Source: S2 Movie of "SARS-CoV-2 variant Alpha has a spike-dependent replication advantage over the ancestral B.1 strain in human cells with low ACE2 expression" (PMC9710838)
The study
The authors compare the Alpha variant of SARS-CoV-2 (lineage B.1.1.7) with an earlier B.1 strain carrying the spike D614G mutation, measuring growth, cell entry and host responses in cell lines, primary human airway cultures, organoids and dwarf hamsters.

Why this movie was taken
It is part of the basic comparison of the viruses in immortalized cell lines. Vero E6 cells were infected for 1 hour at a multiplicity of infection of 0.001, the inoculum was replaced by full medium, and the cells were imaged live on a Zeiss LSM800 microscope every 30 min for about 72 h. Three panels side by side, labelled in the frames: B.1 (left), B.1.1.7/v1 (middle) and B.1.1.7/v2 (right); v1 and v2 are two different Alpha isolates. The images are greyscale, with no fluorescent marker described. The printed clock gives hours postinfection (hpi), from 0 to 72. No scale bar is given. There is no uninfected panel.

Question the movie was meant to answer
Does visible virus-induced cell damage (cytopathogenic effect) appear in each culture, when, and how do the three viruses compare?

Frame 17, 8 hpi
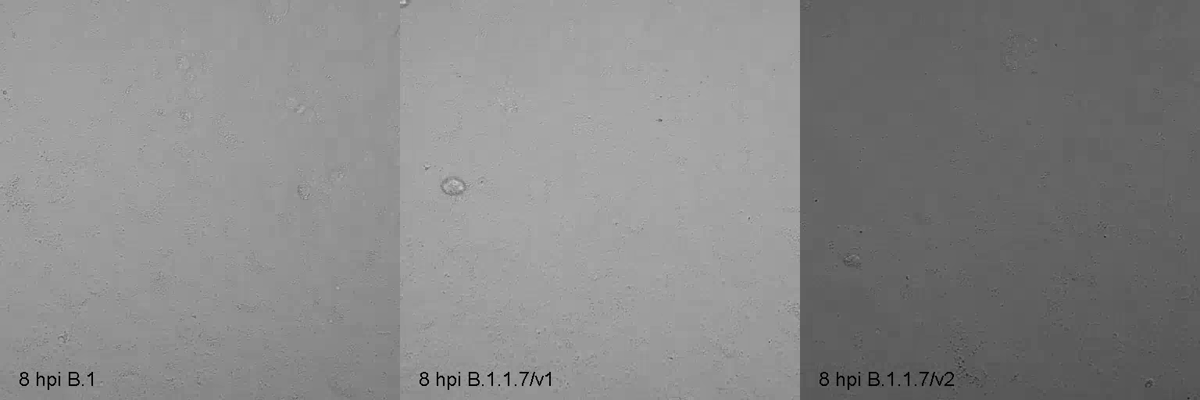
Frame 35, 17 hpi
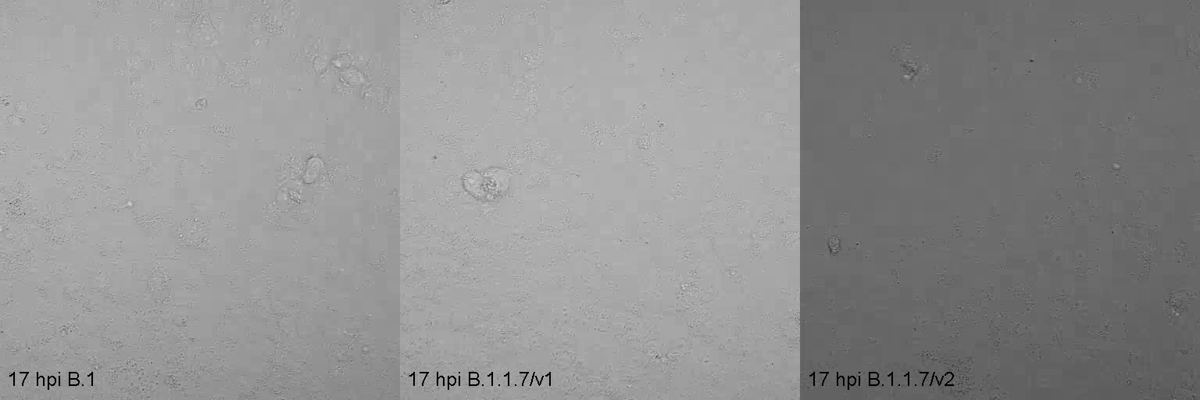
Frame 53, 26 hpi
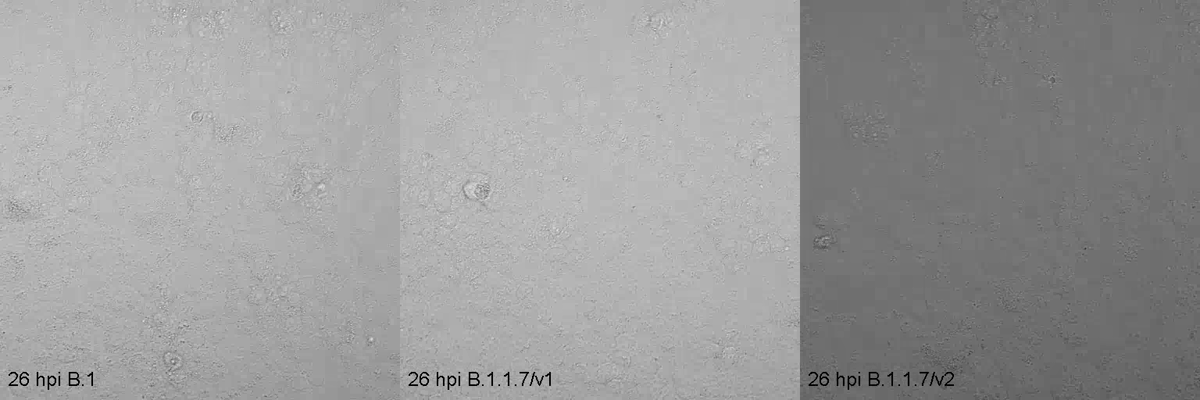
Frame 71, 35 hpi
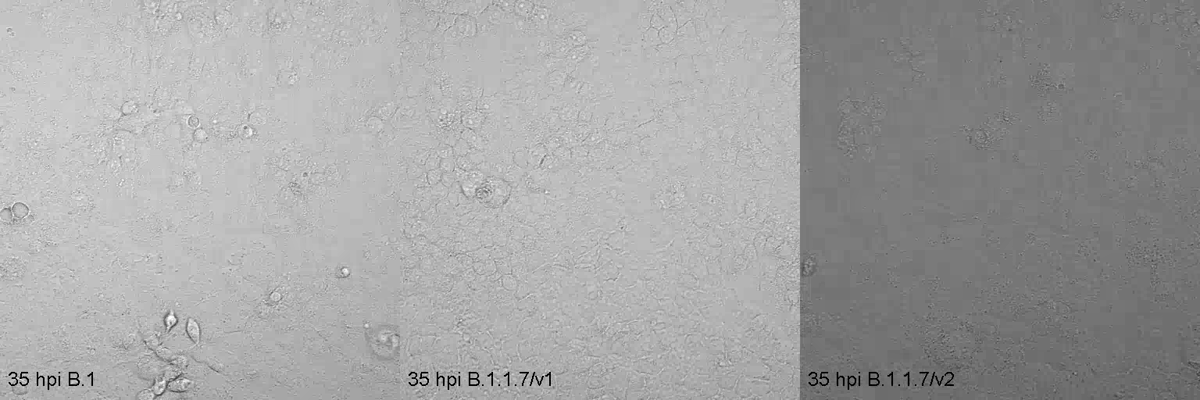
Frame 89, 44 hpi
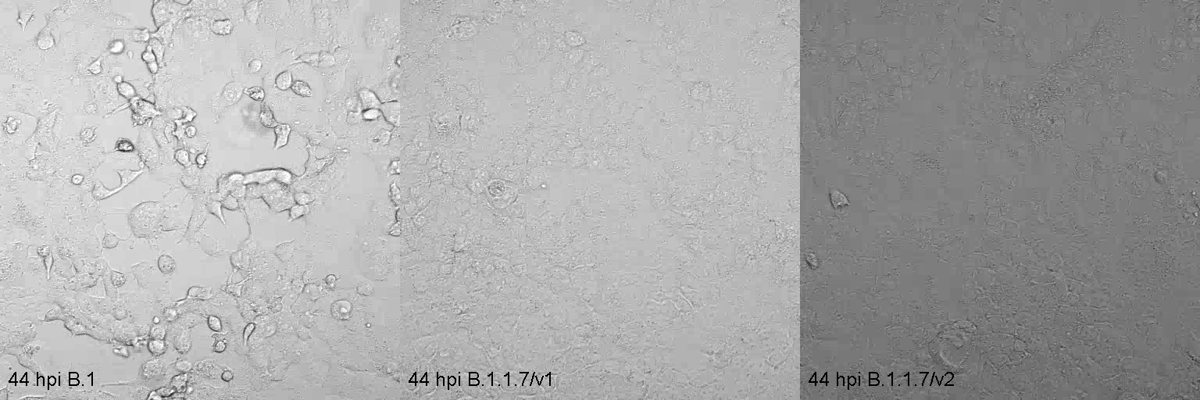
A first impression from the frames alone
The B.1 patch that contracts as a unit near 39 hpi appears to sit where a granular patch was already present by about 4 hpi. Seen: in the close-up series, a granular patch stays at nearly the same place from about frame 9 through frame 71. The sharply outlined contracting body at frame 79 lies at that place. From about frame 21 a small round body also stays beside it. Established: at a multiplicity of 0.001, 4 hpi is too early for spike-driven fusion of many cells. Inference: at least this unit may be a pre-existing large, polyploid or multinucleate Vero cell, or a granular cell group, that later fails. That would weaken the reading that unit-like contraction means virus-made syncytia. It also raises the possibility that giant cells are early or especially visible sites of damage.

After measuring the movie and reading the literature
Early granular spot later becomes a contracting mass
In the B.1 culture a grainy spot visible from about 4 hours stays in place and becomes part of a large mass that pulls together and lifts off at 38 to 42 hours, but only 2 of 7 such masses that were traced back had an early spot, and whether the spot was one large cell there before infection is untested.

The decisive tests cannot be run: there is no uninfected panel and no nuclear or membrane label. Whether the patch is one cell, has many nuclei or was there before infection is therefore untested.

What can be seen is this. In the B.1 culture one of the early large pieces to fail does so between 38 and about 42 hpi: granular material thickens, gains a sharp edge, shrinks and lifts out of focus at frame 84. The reader said it sits where a granular patch was already present at about 4 hpi. That is right for this one event. After drift correction the patch is seen in every frame from 7-8 to 75, its texture exceeds its surroundings in all 69 frames, and its centroid stays within about 11 px over frames 9-53. The link is weaker in frames 61-75, when about 7% of random places are as textured, and rests there on visual continuity.

The simplest reading is a thick granular cell or cluster already in the layer. Four hours at MOI 0.001 is early for virus-made fusion, but that is inference. The contracting mass is about twice as wide as the patch, and granular texture spreads sideways from about frame 46. So the patch may be only the core, or only the marker, of a unit enlarged by fusion or by dragging neighbours. The movie cannot separate these.

As a rule it fails. Of seven contracting units traced back, two had an early patch: this one and a second B.1 unit. None of three units in the S2 Alpha/v2 panel did, nor one in S1 Alpha/v2. One S2 Alpha/v2 unit shows no patch in frames 7-44 and then grows, which fits virus-made fusion. The finding therefore cautions against calling every large unit a syncytium, but does not overturn that reading.

Early granular cells are also not shown to fail first. Of five followed, two B.1 patches contracted by frame 100; an S1 Alpha/v2 patch stayed flat until about frame 132 and rounded at 134-136, about 20 h after its neighbour; a B.1 giant cell stayed attached to the end, though its early texture was weak; a left-edge patch is unclear late. A field-wide test leaned towards earlier damage at textured sites but was confounded and is not used.

The paper reports only onset of visible damage, near 40 h for B.1 at this dose. The nearest paper opened reports syncytia in infected, not uninfected, Vero E6 cells at 24 h. What remains new is one or two units traced backwards in one field: real, probably ordinary, and of modest interest.

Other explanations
(1) The patch only marks the place, and the unit is mainly a virus-made syncytium or retracting sheet built later from neighbours (about 30%). For: spread from about frame 46 and the 50-58 px width; S2 v2 unit U2 has no early patch (core ratio 1.1 and 0.8 in frames 7-44) and emerges later (2.5-3.1 in 45-75). Against: no fusion event seen; focus and contrast change meanwhile. (2) Debris or a dead granular cell lying on the layer (about 10%). For: round bodies lie beside it. Against: flat, holds place within about 11 px over frames 9-53, granules visible inside the mass. (3) Chance overlap or compression artefact (about 5%). For: 5.7% of field as textured early; about 7% in frames 61-75. Against: gap-free sequence. The separate claim that granular cells are early sites of damage is not supported: among five early granular objects followed to the end or to contraction, two B.1 patches contracted by frame 100, the S1 v2 patch rounded only at 134-136, and two B.1 objects were not seen to contract by frame 145: a giant cell at (152,213), whose early ratio is only 1.55 (18.5% of random), and a left-edge patch cut by the panel edge and unclear late. A sixth, (158,268), dispersed.

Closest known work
PMC8904465 (opened, passages) is nearest: infected Vero E6 form large multinucleate syncytia at 24 hpi, and the authors did not see fusion in uninfected cells. Same: cell line, virus, large units. Differs: fixed endpoints, no tracing of a unit back in time; it favours the fusion rival. What is left as new: one unit (at most two) traced back to a granular patch at about 4 hpi or earlier. PMC7654748 (opened, passages): SARS-CoV-2 cytopathology in Vero E6; passages read do not address pre-existing large cells. PMC9332840 and PMC5343895 (not opened, search abstracts only): giant multinucleated cells in senescence and irradiated cancer cells; background only.

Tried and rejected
Corrected since the first draft: I had listed the S1 v2 patch as a survivor; later frames show it rounds up at 134-136. I had also relied on a B.1 giant cell as a clear early patch; its early texture is weak (1.55). Field-wide test of early texture against time of damage: first threshold tripped at once by compression; second gave mean rank 0.25 for 48 peaks (0.5 = chance), in favour of earlier damage, but it is confounded because textured sites cross a texture threshold without contracting, many were already above it and some are round bodies. Not used. Phase correlation over 4-frame gaps replaced by frame-to-frame correlation. Centroid tracking after about frame 54 rejected.

